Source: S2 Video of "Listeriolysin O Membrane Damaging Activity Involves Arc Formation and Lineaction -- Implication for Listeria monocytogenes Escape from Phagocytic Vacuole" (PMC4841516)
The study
Listeriolysin O (LLO) is a cholesterol-dependent toxin that Listeria monocytogenes needs to escape from the phagocytic vacuole. The authors add purified LLO to artificial membranes and film it with high-speed atomic force microscopy (HS-AFM), varying membrane cholesterol and pH.

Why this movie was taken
It is part of the basic description of how LLO behaves over time on a membrane. There are no cells and no fluorescence: a fine tip scans a DOPC/cholesterol bilayer on mica (the exact mix for this movie is not stated; probably 4:1), at room temperature with 500 nM LLO in pH 5.6 buffer containing EDTA. Colour shows height: dark is the membrane surface, brighter is protruding LLO; the full colour scale is 13 nm. Single panel, image size 150 nm, 1 s per image, 22 frames; no readable clock. A green mark at the right edge is not explained.

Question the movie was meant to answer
What do LLO molecules do on the membrane surface over seconds, and do their number, shape, size or height change?

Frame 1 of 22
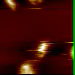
Listeriolysin O is a secreted, four-domain toxin. Work on it and related cholesterol-dependent toxins shows that domain 4 binds membrane cholesterol, that monomers stand upright and join side by side into arcs or rings, and that these prepores then collapse by a few nanometres as they push β-hairpins through the bilayer; LLO itself drops from about 11 to 7 nm (PMC5381700). *Listeria* needs this in the acidifying vacuole, which the pH 5.6 buffer resembles. Here only toxin, lipid and cholesterol are present, so anything that happens is intrinsic to them. The movie asks whether the bound toxin moves, assembles, changes height or leaves over seconds.

LLO is already on the membrane but sparse: a handful of protrusions stand on mostly bare bilayer, some cut off by the image border. They are roughly 15–30 nm across, and one is clearly elongated. That is too large for single upright monomers, even allowing for tip broadening, so they are probably small oligomers or arcs; no closed ring is resolved. Most have brightest parts toward the top of the height scale, which would suit a tall prepore, but one frame cannot establish that. The one cut by the upper border is different: it shows only a low, curved rim, so it may be in a lower conformation or just be its edge. The central particle also has a lower part along its underside. Its ragged outline and isolated single-line streaks suggest molecules moving while the tip scans, probably by lateral diffusion, although the tip may push them or they may bind only briefly.

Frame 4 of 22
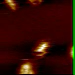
LLO is holding its place on the membrane: over these three seconds the same few oligomers remain, none visibly joins or leaves, and the outer ones barely shift. Their heights show no lasting drop, so there is no sign here of prepores collapsing into the bilayer.

The exception is the central oligomer, which stays within a few nanometres of its site but turns and changes outline. Its tall ridge swings from fairly upright to clearly oblique and looks somewhat longer, and a lower, curved strip now stands apart from it across a gap. Probably this is a small arc pivoting on its cholesterol-bound feet, with a shorter or less stable second piece beside it. Subunit gain or motion during scanning could also explain the lengthening. This weakens my earlier suggestion of free lateral diffusion for this particle. Brief streaks keep appearing at changing spots nearby, so some smaller LLO species are probably still mobile or binding only briefly.

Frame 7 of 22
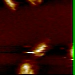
The central LLO oligomer is rocking around a fixed site rather than growing. Its tall ridge swung upright and compact one second after the last note, then returned to the oblique pose, now slightly slimmer. That reversal makes subunit gain a poor explanation for the lengthening I noted earlier. The lower strip stays beside it throughout, its gap opening and closing, so the two are probably linked or neighbouring pieces of one loosely held assembly. Weak anchoring by cholesterol-bound domain 4, without inserted hairpins, would allow such motion, though tip pushing could contribute.

The other oligomers keep their places, shapes and heights; the one at the upper left remains a slanting, slightly bent ridge running out of the field. Tall, single-line streaks now appear right beside the central and edge oligomers, while the open bilayer above stays quiet. These are probably mobile LLO molecules meeting existing oligomers, or loose subunits knocked by the tip. None is visibly captured, and there is still no sustained height drop that would suggest insertion.

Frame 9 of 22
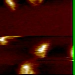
A new LLO particle has reached the membrane, the first clear arrival so far. At the left border, bilayer that was bare one second earlier now carries a tall protrusion about 15 nm across, partly cut off. Its size and height resemble the established oligomers, so it probably arrived already assembled, by sliding in from outside the field or landing from solution, rather than growing there monomer by monomer. A streak some 40 nm long along its upper side, giving way to a compact body, suggests that it moved during the scan and then slowed, although the tip may have dragged it. Whether it stays will separate anchoring from passing contact.

The newcomer also has a lower part along its underside, like the strip beside the central oligomer. Such a strip may therefore be a common feature of these complexes, or partly a tip effect. The central oligomer keeps its oblique pose, with its lower strip now drawn against the ridge. The streaks beside it fade without visible growth, so capture remains unproven. The oligomer at the upper border keeps the low curved rim it had from the start, which supports an arc or part of a ring. The established oligomers still show no lasting drop in height.

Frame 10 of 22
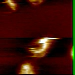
The central LLO assembly has probably met a mobile particle. A very tall piece about 15 nm across now sits at its upper end, and below it the former straight ridge reads as a longer curved arc, open toward the left, with the lower strip still along its outer side. The whole assembly spans roughly 40 nm instead of about 30.

The particle at the left border has vanished in the same second, so that arrival was not stable anchoring. It may have crossed some 80 nm of bilayer to dock here: the tall piece also begins as a horizontal streak that gives way to a compact body. The path was not seen, however, so departure of one molecule and landing of another remain possible, as does tip-driven rearrangement of the arc itself.

Joining of ready-made pieces has precedent. In another movie of this study, an LLO oligomer roughly doubles in area within one second as a second arc appears against it and stays. LLO arcs have been seen to fuse (PMC5381700), and tracked complexes of perfringolysin occasionally merge (PMC10086847). Here one frame cannot show a lasting bond. The other oligomers hold their places, and none shows a drop that would suggest insertion.

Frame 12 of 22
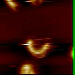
The enlarged central LLO assembly has stayed together as one arc, and it is turning on the membrane. Its opening swings from the left, through the upper left, to the top within two seconds: the left limb climbs while the right one shortens, as if the arc were sliding round its own curve. Its ridge keeps a length of about 55–60 nm over the last second, so this is rotation rather than growth at one end. Its radius is about 15 nm, near that of full LLO rings (about 17 nm, PMC5381700), so subunit packing probably already sets the curve. The fainter outer strip stays put, so the two are less rigidly linked than I suggested, unless the strip is partly the tip's second image of the arc's base.

The very tall piece is no longer a separate body. It may have joined end to end, which would fit the lasting longer arc, but it could also have left or been displaced by the tip. Streaks persist at the arc's ends, probably loose ends or mobile toxin.

The arc's crest now reads somewhat lower than the short ridge did, by more than the slight dimming of its neighbours. It still stands far above the outer strip, so a better seated, less tilted chain is likelier than insertion. Easy turning fits an arc not locked into the bilayer, but inserted oligomers of streptolysin also diffuse (PMC9884259), so motion alone does not settle it. The outer oligomers barely change.

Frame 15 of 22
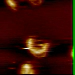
The central LLO arc has paused its turning and is holding together as an open arc. Its mouth has faced the same way for three seconds, and its ridge, still about 60 nm long, shows no clear gain or loss. That persistence supports a stable chain of subunits, probably produced by the earlier encounter, though the joining itself was not resolved.

The arc holds its curve: its limbs stay about 30 nm apart. In the last second only the end of the left limb straightens, and streaky material approaching ridge height appears between the limbs. This may be mobile LLO caught inside the curve or a limb shifting as the tip passes; it does not yet show ring closure. Very tall streaks touch the arc's outer left flank in three of the four images, at different positions, without lasting attachment, so they are brief contacts or tip disturbance.

The fainter outer strip still follows the arc. Its lower height could reflect motion, a different conformation or a second image made by the tip, but no tall-to-low transition was seen. The neighbouring oligomers remain in place.

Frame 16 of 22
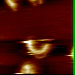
The central LLO arc has kept its chain of subunits while a very tall particle appears at the end of its left limb. The streaky material between the limbs is largely gone after one second, leaving a clean curved ridge around low membrane, so it was not a stable part of the arc. The limbs still stand about 30 nm apart, so whatever filled the mouth came and went without spreading the chain.

The tall piece, nearly 20 nm across including its streak, resembles the one seen at the earlier encounter. It is probably another mobile LLO particle touching the arc's free end, where a subunit interface should be exposed, but a loose end subunit lifted or pushed by the tip would look similar. A thin line crosses the mouth for only a few scan lines and misses the right limb's tip, so it suggests motion during the scan and not ring closure.

The outer strip remains lower and fainter, and the main ridge shows no drop that would suggest insertion; bilayer and neighbours all read slightly higher in this image, so its brighter ridge is not growth either.

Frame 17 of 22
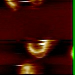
The central LLO arc seems to be sliding back round its own curve: its left limb is now shorter and its right limb longer and more upright, reversing the direction seen earlier. The ridge still measures about 60 nm, so a small rotation of one chain explains this better than simple growth at one end, although subunit loss on the left matched by gain on the right is possible. Back-and-forth motion shows that nothing pins the arc firmly, as expected if it is held by reversible cholesterol contacts, although inserted oligomers can also move.

The very tall piece at the left end did not stay. Tall material now touches the inner side of the right limb, broken by low scan lines, so it is not a settled body. One mobile particle may have switched ends, but a loose end lifted by the tip is just as plausible; this weakens my docking reading of the last note.

The lower outer strip keeps its place, the mouth stays open, and the main ridge shows no collapse.

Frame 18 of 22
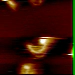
A tall LLO body now seems to linger at the end of the central arc's right limb. One second ago the tip met it only in broken lines there. Now it reads as a continuous body about 15 nm across, so it stayed put for more of the scan. This revives the docking reading I weakened in the last note, although a loose end subunit lifted by the tip still fits. It stands clearly taller than the ridge, so it has not simply become another subunit in the same pose.

The arc itself barely changes width: the tip of the left limb leans out by a few nanometres, but lower down the limbs stay just under 30 nm apart, and the ridge keeps its length of roughly 60 nm. Intermediate-height material fills the bottom of the curve, but its straight edges follow the scan lines. It is therefore probably mobile toxin or a moving limb, not ring closure.

The outer strip stands apart across a clearer gap, which again suggests loose linkage. Neither the ridge nor the neighbouring oligomers show a collapse.

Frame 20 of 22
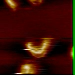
The central LLO arc has lost the very tall body from its right limb but kept its chain of subunits. The body was still there after one second, though split by scan lines and less compact. A second later the limb continues through that place at ordinary ridge height. An end segment that had been lifted or tilted may have settled back into line; a mobile particle leaving and exposing the limb beneath fits equally well. The ridge runs about 65 nm, too close to the earlier 60 nm to claim growth. My docking reading is therefore still unproven, and lasting addition is not shown. The tall piece ends level with the ridge, not below it, so its drop is no sign of insertion.

The left end is also restless: it was cut short beside a streak, then reappeared. The outer strip again lies against the ridge, supporting loose linkage. The mouth stays open, and the neighbouring oligomers hold their places and heights.

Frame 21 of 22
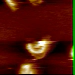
A very tall body is back on the central LLO arc's right limb one second after that limb looked ordinary. The chain beneath it has not visibly bent: at the same level its limbs still stand about 30 nm apart, and the mouth looks narrower because the body covers part of it. The body, about 15 nm across, leans into the mouth over several scan lines. Its repeated return to this limb slightly favours a loose end segment that lifts or folds inward, perhaps pushed by the tip, over a series of independent visitors. One mobile particle rebinding at the same free end remains possible.

Intermediate-height material reaches from this body toward the left limb, nearly enclosing a small low slot. It stays below the ridge, and similar filling vanished before, so ring closure is not shown. Bare bilayer and neighbouring oligomers also read slightly higher, so the brighter ridge is not evidence of growth. The outer strip remains lower, and no collapse is visible.

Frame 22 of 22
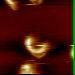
The central LLO arc has turned again in its original direction. Its left limb climbs about 15 nm while its right limb shortens, so the mouth now faces the upper right. The ridge still measures 60–65 nm, which favours one chain sliding round its own curve over net growth. The very tall body has left the right limb, leaving only a single-line streak, and the material across the mouth has gone too, so the near-enclosure one second ago was not ring closure. The left limb is now the brightest part. A particle switching ends could explain that, as could an end segment tilting, so docking stays unproven.

Over these 21 seconds the central oligomer changed from a short ridge to a longer open arc that turned to and fro while its limbs stayed about 30 nm apart, and its neighbours largely held their places. The lower outer strip stayed beside it. No ring closed. The arc's crest mostly read somewhat lower than the original ridge, but in this study's prepore-to-pore movie an arc limb falls almost to membrane level within one image, and nothing like that happens here; insertion is not shown. The mobility suits reversible cholesterol binding before insertion. It is not proof, because inserted oligomers of related toxins can also move and the tip may contribute.

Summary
LLO binds membrane cholesterol through domain 4. In related toxins, upright subunits join into arcs or rings, then drop a few nanometres as they insert; LLO falls from about 11 to 7 nm (PMC5381700). Here a few LLO oligomers already stand on mostly bare bilayer at 0 s. The central one, a short ridge with a lower strip beside it, rocks around a fixed site until 8 s, when another particle appears at the left border. At 9 s that particle is gone and the central assembly is suddenly longer, probably because the two met, though the path was not seen. From 10–11 s a single open arc of 55–60 nm is clear. Until 21 s it slides back and forth round its own curve, about 15 nm in radius, while very tall bodies come and go at its ends. It stays near 60–65 nm. Its neighbours largely hold their places. This mobility suits reversible cholesterol contacts before insertion, but inserted oligomers of a related toxin also diffuse (PMC9884259), and the scanning tip may contribute.

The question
Partly answered. LLO on the membrane is dynamic: a particle arrives and disappears within a second (frames 9–10), and one oligomer changes from a short ridge to a longer open arc (frames 9–12), then turns (frames 12–22) while keeping its width. The number of established oligomers does not clearly change, and most keep their shape and place. Size clearly rises for only one oligomer, in one step rather than gradually. Very tall bodies appear at the arc's ends (frames 10, 16, 17–19, 21). After joining, the arc's crest mostly reads somewhat lower than the earlier ridge, but no oligomer makes the near-complete drop seen in this study's prepore-to-pore movie, so insertion and pore formation are not shown. The time covered is short, few oligomers are in view, and the joining step was not resolved.

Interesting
1. The central oligomer lengthens abruptly as a nearby particle vanishes. LLO arcs may grow by merging preformed pieces as well as by adding monomers. Another movie of this study shows an oligomer double within one second as a second arc attaches and stays; for perfringolysin such merging occurs but monomer addition dominates (PMC10086847). Confidence is moderate. Faster imaging of many encounters, after washing out free toxin, would test it.

2. A lower strip lies along the underside of the central oligomer from the first image to the end, and hardly moves while the arc turns. It could be a second, shorter chain in a different conformation, perhaps inserted, or a blurred mobile one. The visitor at 8 s and the oligomer in the annealing movie have similar low fringes, so an uneven tip could also produce it. Confidence is low. Rotating the scan direction or changing the tip would expose an artefact; height profiles compared with a disulfide-locked LLO that cannot insert would test the conformation.

3. Very tall bodies return to the arc's free ends, for about one to three seconds at a time. They could be loosely held end subunits that lift or tilt, or mobile LLO testing exposed interfaces. Confidence is low, because the tip could cause either. Varying tip force and scan direction would expose tip effects, and removing free and loosely bound LLO would show whether visitors are needed.

